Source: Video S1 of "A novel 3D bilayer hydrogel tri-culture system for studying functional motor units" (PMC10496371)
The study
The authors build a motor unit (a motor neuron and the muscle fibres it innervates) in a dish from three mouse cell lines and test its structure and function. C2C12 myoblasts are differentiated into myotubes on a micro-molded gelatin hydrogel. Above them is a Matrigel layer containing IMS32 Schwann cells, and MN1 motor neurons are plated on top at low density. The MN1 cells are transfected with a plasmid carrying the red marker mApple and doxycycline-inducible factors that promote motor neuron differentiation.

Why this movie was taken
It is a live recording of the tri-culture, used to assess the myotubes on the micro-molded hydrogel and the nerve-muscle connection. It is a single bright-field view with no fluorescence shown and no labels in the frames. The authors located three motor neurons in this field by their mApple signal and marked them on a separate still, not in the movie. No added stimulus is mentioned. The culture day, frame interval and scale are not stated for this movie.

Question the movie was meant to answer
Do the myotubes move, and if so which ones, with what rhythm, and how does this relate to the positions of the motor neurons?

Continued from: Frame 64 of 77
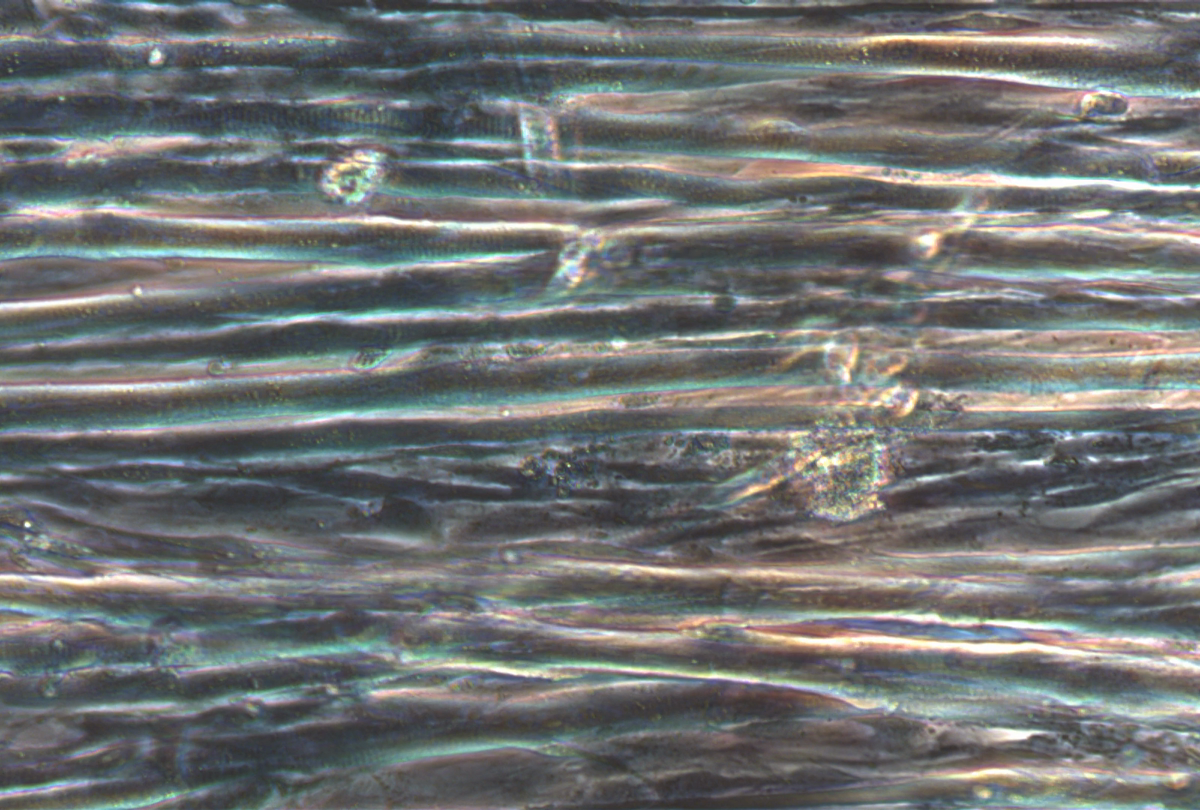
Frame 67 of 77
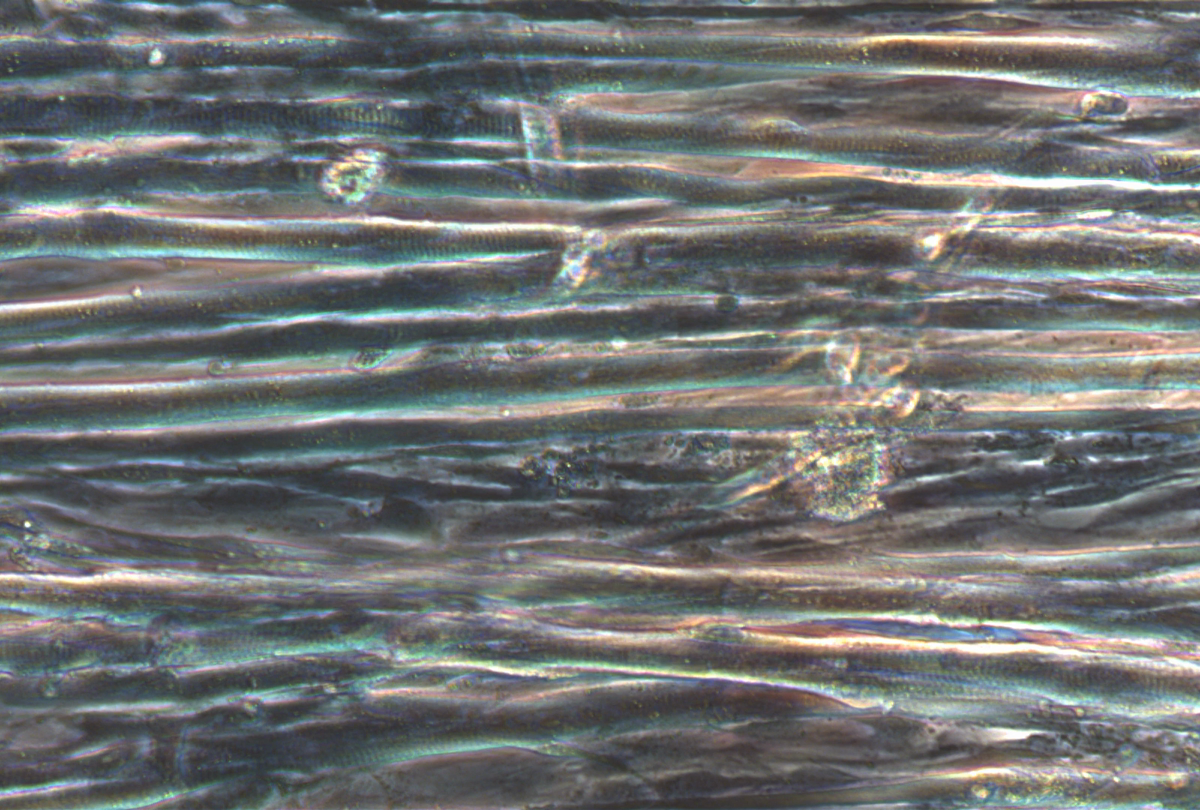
The shared contraction ends at frame 65, and then one fibre contracts again without its partners. At frame 65 the fibre just below the thin, irregular ones regains its granular streak and rounded body, the lower myotube's cross-bands sharpen, and the small bright cell slides back along the upper fibres. Calcium re-uptake and elastic recoil of the gel would explain this near-simultaneous relaxation.

At frames 66–67 that first fibre's streak smooths again and its rounded body shifts and softens. The small bright cell holds its recovered position, and the lower myotube keeps its cross-bands. This contraction is confined to one fibre and comes about three frames after its last, so it is the next beat of its regular rhythm.

The fibre therefore needs neither a pull from its neighbours nor their activation. A spontaneous pacemaker in its own membrane, or a neuronal input reaching only this fibre, would both fit.

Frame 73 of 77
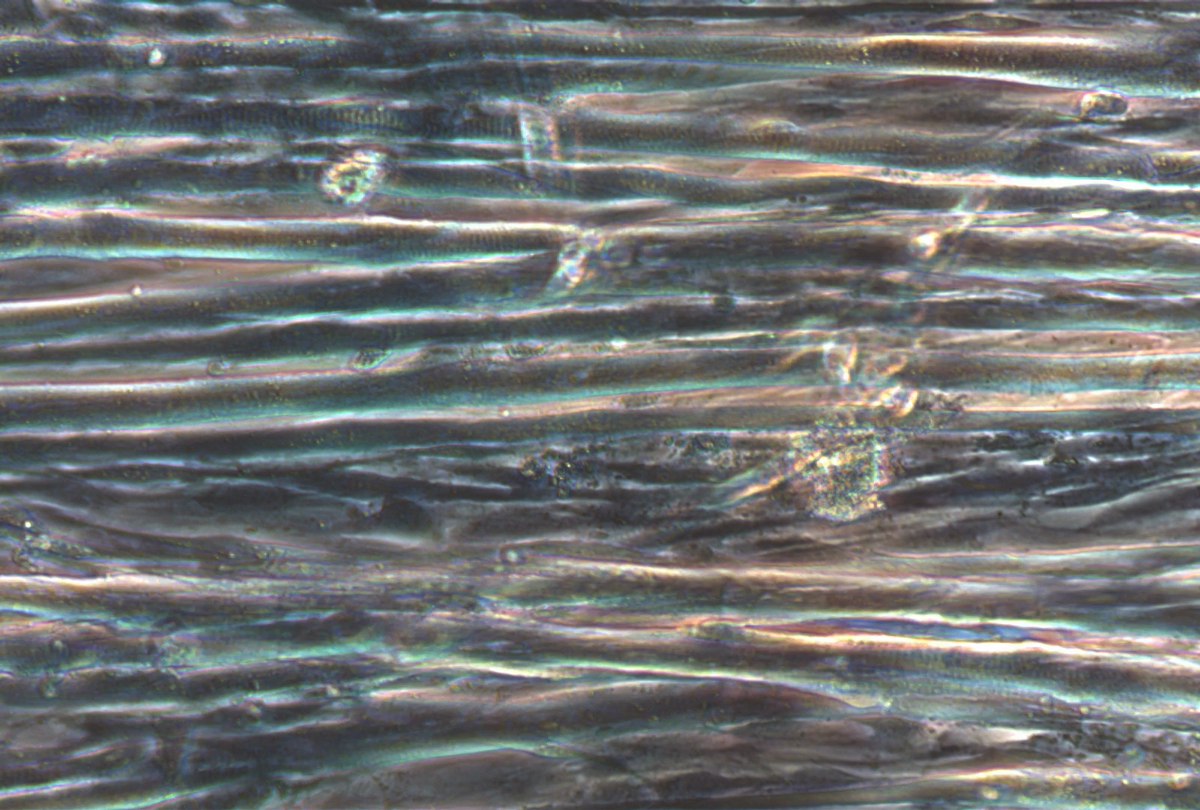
The fibre just below the thin, irregular ones beats once more alone, and then all the active myotubes contract together in the strongest shared twitch so far. The rounded body is back in place at frames 68–69, slides and softens at frame 70, and has returned by frame 71, while the upper group stays still.

At frame 73 the small bright cell is dragged far along the upper fibres, the angular cell and the cells above the clump follow, and the lower myotubes move the other way and blur over much of their width. The single fibre joins: its rounded body is displaced in the same direction as in its own beats. It is due at this time, and in earlier shared twitches such as frames 26 and 35 the body did not move, so this is probably its own contraction and not passive drag.

The clump and the thin fibres between the groups stay fixed. Shared input or electrical continuity fits the two larger groups better than pull through the gel. Their spacing remains irregular.

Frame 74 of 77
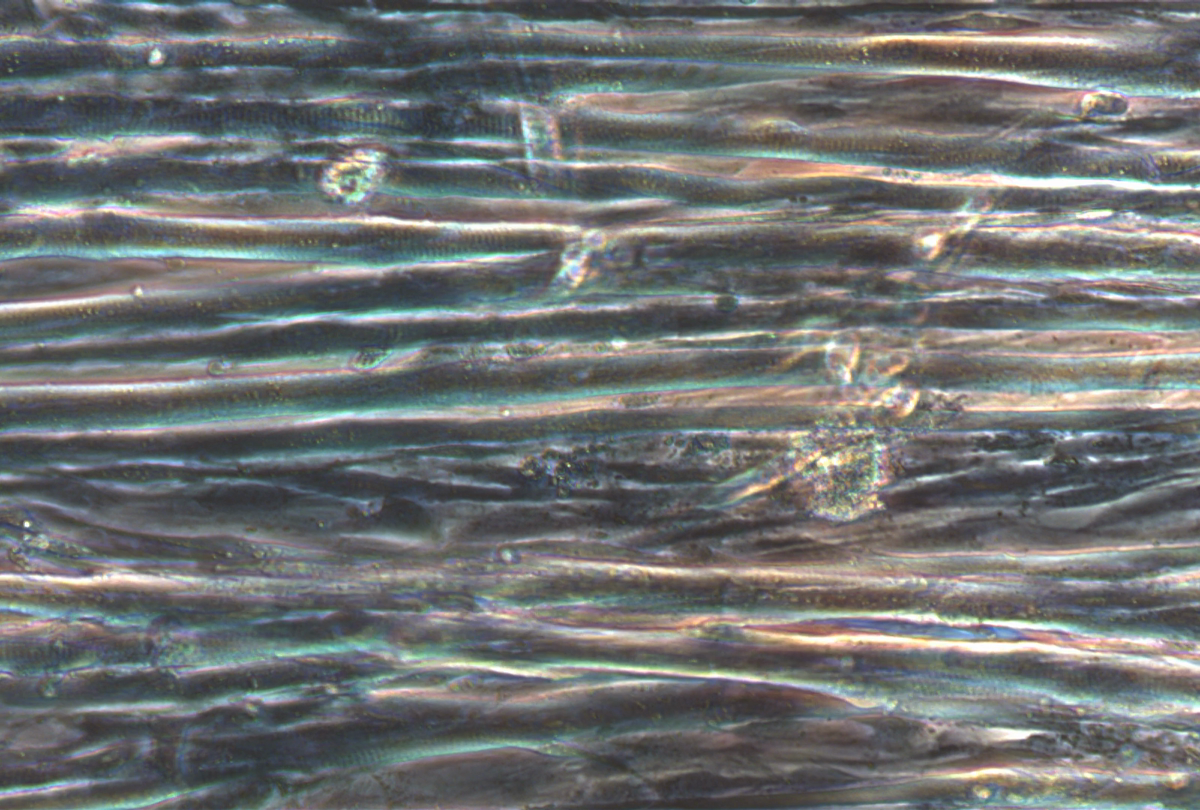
The upper group relaxes in this step, while part of the lower sheet is slower to recover. The small bright cell slides back nearly to rest, with the angular cell and the cells above the clump, as calcium is pumped away and the gel recoils. In the fibre just below the thin, irregular ones, the rounded body is sharp and back in its resting place, so its beat at frame 73 has also ended.

The bright-edged lower myotube with the tapering border and the cross-banded fibre beside it are still displaced. The same fibres lagged at frames 29 and 48–49, so they probably relax more slowly after a strong activation, or receive a second one. The clump and thin fibres stay fixed.

The different recovery times show that the lower myotubes do not act as one mechanical unit, even when they start together.

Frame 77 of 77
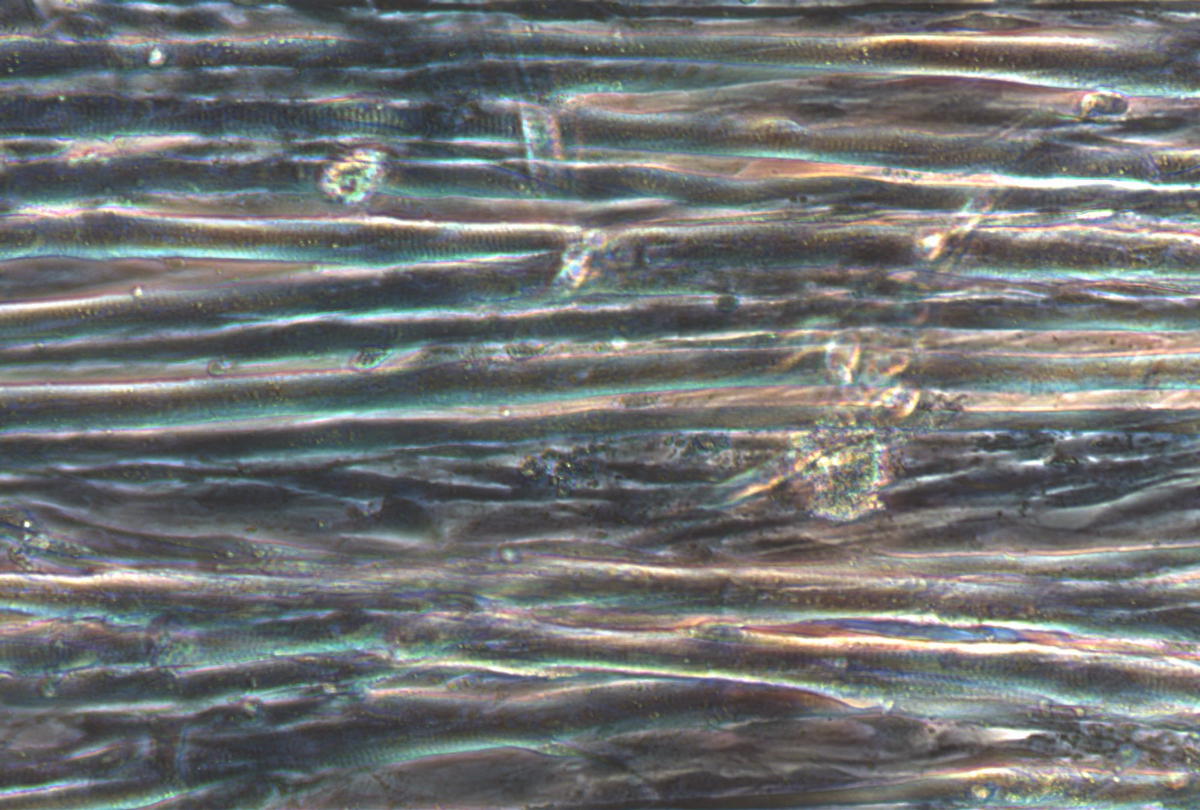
The fibre just below the thin, irregular ones beats once more on its own, three frames after its last contraction. Its granular streak and rounded body are clear at frame 75, the streak smooths and the body fades at frame 76, and both partly return by frame 77, which fits brief calcium release followed by re-uptake and gel recoil. The small bright cell over the upper group holds still and the lower cross-banded myotube keeps its bands, so neither needs to move for this fibre to act.

Overall, this fibre beats about every 3.3 frames throughout, some two dozen times. The upper group and the lower cross-banded myotubes twitch together about fifteen times at irregular intervals, less often toward the end. The two patterns do not keep a fixed phase, while the thin fibres between and much of the sheet stay still.

This suggests at least two independent sources of excitation. Assigning either to motor neurons would require their mApple positions and a test such as blocking acetylcholine receptors.

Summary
C2C12 myotubes, aligned by the molded gelatin, carry cross-bands, so their sarcomeres can shorten along the grooves and pull on attached cells. Presumably calcium release starts each twitch, and calcium re-uptake with gel recoil ends it; neither calcium nor neuronal firing is visible.

Two patterns run side by side. An upper group, which drags the small bright cell, and the lower cross-banded myotubes contract together, shifting in opposite directions, around frames 1, 4–5, 8–9, 14, 19–20, 26, 28, 31–32, 35, 40, 46–49 (probably two overlapping contractions), 55–56, 63–64 and 73. The movie opens during a contraction. The cells return to the same place each time, which rules out crawling.

The fibre just below the thin, irregular ones beats about every 3.3 frames throughout: around frames 1, 4–5, 8, 11, 14–15, 18, 21, 24, 27, 30–31, 34, 37, 40, 44, 47, 50, 53–54, 57, 60, 63–64, 66–67, 70, 73 and 76. The granular clump and the thin fibres beside it stay fixed.

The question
The movie answers this partly. Some myotubes do move: the upper group, the lower cross-banded myotubes (including a bright-edged one with its own late contractions at 29, 48–49 and 74) and the single fibre between them. The topmost fibres and the thin fibres around the clump hardly move.

There are two rhythms. The single fibre is regular: 24 beats, 3.25 frames apart on average, varying by about 7%. The two larger groups are irregular, about 2 to 9 frames apart, and become sparser after frame 41. Their twitches fall at any phase of the single fibre's cycle. Most twitches last one or two frames. Without a frame interval no rate can be given, and a faster beat sampled too slowly cannot be fully excluded.

The relation to motor neurons is not answered. The mApple positions are absent, shape cannot identify the neurons, and C2C12 myotubes can contract spontaneously without them (PMC6555731).

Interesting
1. The upper group and lower cross-banded myotubes contract together across motionless fibres, with the lower group often a fraction of a frame ahead. Pull through the gel is therefore unlikely. They could share neuronal input or be electrically connected outside the field: rat myotubes cultured without neurons can fire synchronously, possibly through incomplete fusion (PMC5095645). I am confident of the pairing, not its cause. Calcium imaging with acetylcholine receptor block, then a gap-junction blocker or a cut between the groups, would separate these.

2. The single fibre keeps its regular beat through the shared twitches, and its rounded body stays put in several of them (19–20, 26, 35, 55–56). It probably has its own pacemaker, muscular or neuronal. In another field from the same study, small, fairly regular beats in a band of myotubes around one bright cell body are likewise mixed with larger, rarer contractions, so the two patterns may be a general feature. Confidence in the rhythm is high. Faster imaging before and after receptor block or tetrodotoxin would show whether the beat needs a neuron.

3. The thin fibres beside the clump never visibly shorten. They may be immature, damaged or simply not activated. Their stillness is clear, the reason a guess. Electrical stimulation, followed by alpha-actinin and viability staining, would distinguish these.

